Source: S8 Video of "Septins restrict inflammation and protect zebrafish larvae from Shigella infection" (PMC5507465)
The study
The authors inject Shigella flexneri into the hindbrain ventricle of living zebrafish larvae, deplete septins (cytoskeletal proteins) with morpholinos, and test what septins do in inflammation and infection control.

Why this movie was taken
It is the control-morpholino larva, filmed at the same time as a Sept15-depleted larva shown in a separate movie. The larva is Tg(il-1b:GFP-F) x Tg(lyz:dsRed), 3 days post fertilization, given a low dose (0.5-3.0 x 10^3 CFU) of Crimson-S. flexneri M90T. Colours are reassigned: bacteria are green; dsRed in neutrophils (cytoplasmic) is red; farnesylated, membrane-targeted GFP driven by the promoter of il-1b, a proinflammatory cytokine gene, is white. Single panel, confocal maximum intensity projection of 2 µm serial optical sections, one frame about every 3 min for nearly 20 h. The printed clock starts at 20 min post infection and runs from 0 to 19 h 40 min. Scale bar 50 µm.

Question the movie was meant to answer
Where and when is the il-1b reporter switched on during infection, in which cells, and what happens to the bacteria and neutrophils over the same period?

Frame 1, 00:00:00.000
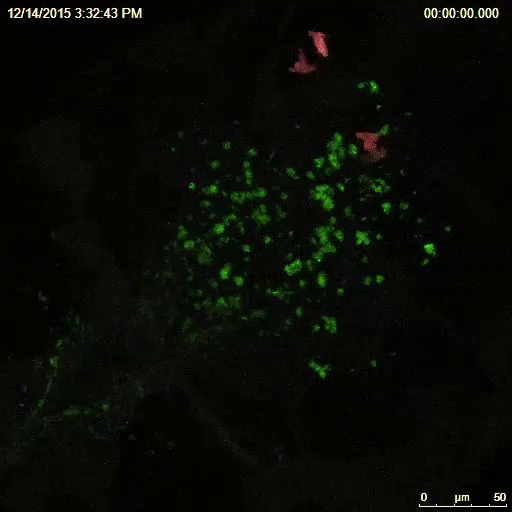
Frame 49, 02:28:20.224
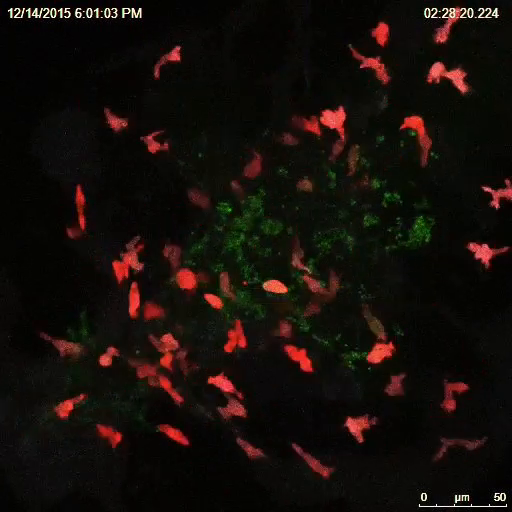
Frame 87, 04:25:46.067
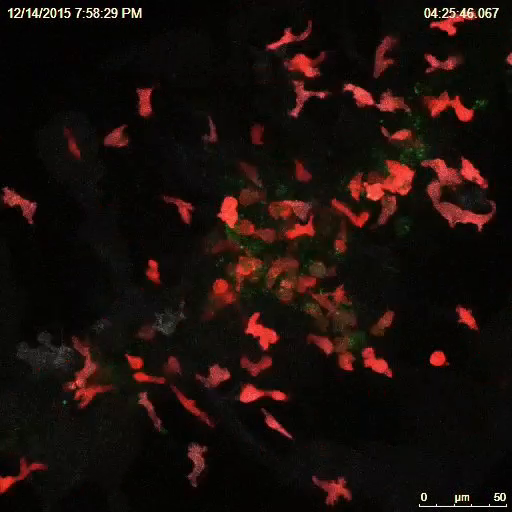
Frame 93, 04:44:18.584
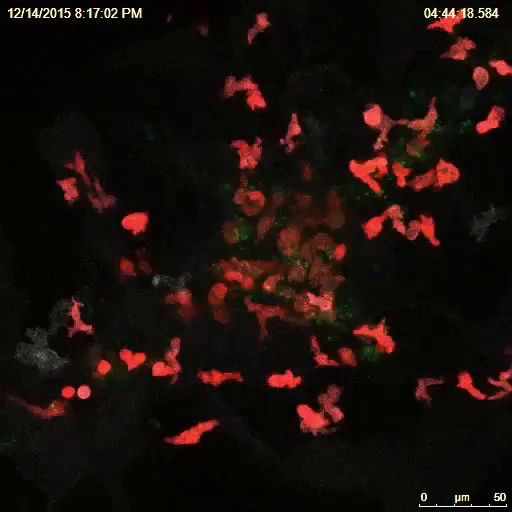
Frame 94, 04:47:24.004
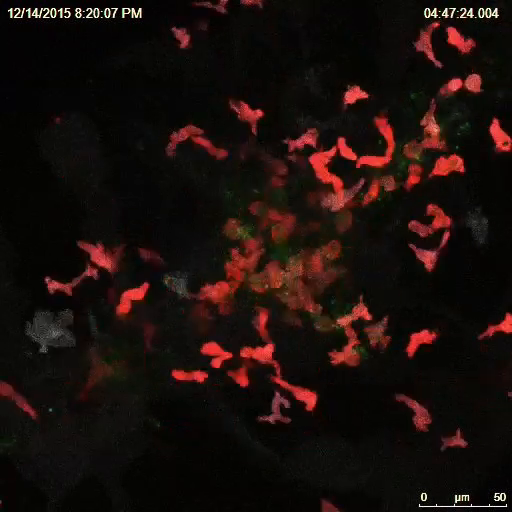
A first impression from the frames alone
The most durable focus lies where bacteria were sparse at the start. Frames: the future patch site holds only scattered specks in the first hour, while the dense cloud lies nearer the later core. The dense area loses most exposed Crimson by about frame 87. Grains at the satellite site persist through repeated neutrophil visits and end beside the densest neutrophil cluster. Starting density therefore does not predict where bacteria last. Inference: bacteria there may sit in tissue, in a poorly accessible pocket or in resistant host cells, while those free in ventricle fluid are easier to collect. Drift of the tissue or of bacteria into the site is an alternative.

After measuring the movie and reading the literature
Last bacterial patch was refilled, not left alone
In one infected fish larva the brightest remaining bacterial patch does end where few bacteria lay at first, but the spot was filled, emptied and refilled from beside it during the first hours, so the movie does not show sparse bacteria surviving in a protected hiding place.

What cannot be tested comes first: the movie has no macrophage or ventricle marker, no depth and no readout of live bacteria, so why bacteria last where they do is open.

The first reader noticed that the longest-lived patch lies where bacteria were sparse. In this one larva the endpoint is real: strong bacterial pixels fall from 1051 to 40 in the core and rise from 98 to 527 in the upper-right patch, where starting density was 6% of the maximum.

What fails is that sparse bacteria stayed and survived. One clump moves from the edge of the dense cloud to near the site between frames 5 and 13, tripling the signal within half an hour. Neutrophils meet it, and by frames 41-45 the zone holds less than at the start (5,009 against 9,124). It refills at frames 58-69, while the neighbouring mid-arm zone empties and the core does not change. The peak is steady only from about frames 80-86. So the final patch is neither the first specks nor that clump; it most likely shifted in from 20-40 µm away, by bacterial, cell or tissue movement that I cannot separate.

Several measurements limit this reading. The arm as a whole goes from 46k to 59k while the rest falls from 388k to 52k, so bacteria already in the wider arm may have lasted. Free signal in the patch is level from frame 84 to the end. The core's also becomes level after about frame 151 (20,306 to 19,760), so the difference arises before about 9 h. The patch's later gain lies on red neutrophils, and dsRed bleed-through is part of it.

In 3 of 4 other movies the brightest position also ends away from the early maximum; S1 is against. The place differs: S2's upper-right patch starts dense and is lost. I did not test filling and refilling there.

The source paper says bacteria aggregate on the ventricle walls and are engulfed by a neutrophil swarm, and Fig 4A shows this focus at 19 hpi. Figs 1 and 2 show other larvae without comparing positions. Persistence in macrophages and scavenging by neutrophils are known; a residue in and beside a macrophage in S1 is a lead only.

What remains is a modest caution: starting positions are temporary, so they should not be read as a map of clearance.

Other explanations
1. Sheltered pocket or tissue (first reader). For: level outside-red signal f84-383, free grains at the outer edge. Against: neutrophils cover 36-39% of the site, early material there was removed, core residue is equally level after f151. About 12%.
2. Resistant or dying host cells. For: cell-sized green blobs, some dsRed-negative; S1 residue in and beside an mCherry+ cell; macrophage persistence known. Against: no marker here. About 35% as a contributor; compatible with the best explanation.
3. Neutrophils carry bacteria in. For: later rise tracks red coverage. Against: bleed-through, no carrier tracked. About 35% as a contributor.
4. Tissue movement. Slow drift about 14 µm cannot span 60-90 µm, but an abrupt local shift could explain the 20-40 µm refill at f58-69; about 25% as a contributor there.
5. Imaging depth or cells covering the core: untestable in a projection.

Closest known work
Nearest: PMC5507465 (source, opened): wall aggregation then swarm engulfment. Left as new: only the measured fill-empty-refill and the mismatch of start and end positions in one larva. PMC3764221 (opened): S. flexneri persists in macrophages, neutrophils kill and scavenge; blood/mesenchyme injection, no position map. It lists Colucci-Guyon 2011 (title seen only, not opened): neutrophils engulf only surface-associated microbes. PMC10582909 (opened): S. sonnei persistence, 40% of signal with macrophages at 144 hpi. PMC4915066 (opened): directional ventricular fluid movement, no bacteria. PMC7035342 (opened): static spatial metrics of M. marinum foci. PMC10184671 (opened): Shigella and neutrophils over time, no position comparison in passages read.

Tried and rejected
My own first version, that the clump of f5-13 founded the patch, was rejected by a check. First automated clump track locked onto a neighbour, replaced by a track windowed on positions read by eye. Rigid registration disagreed between regions, used only as a bound. Sums inside red cells rejected as bacterial counts (bleed-through). Live, dead and digested bacteria cannot be separated.

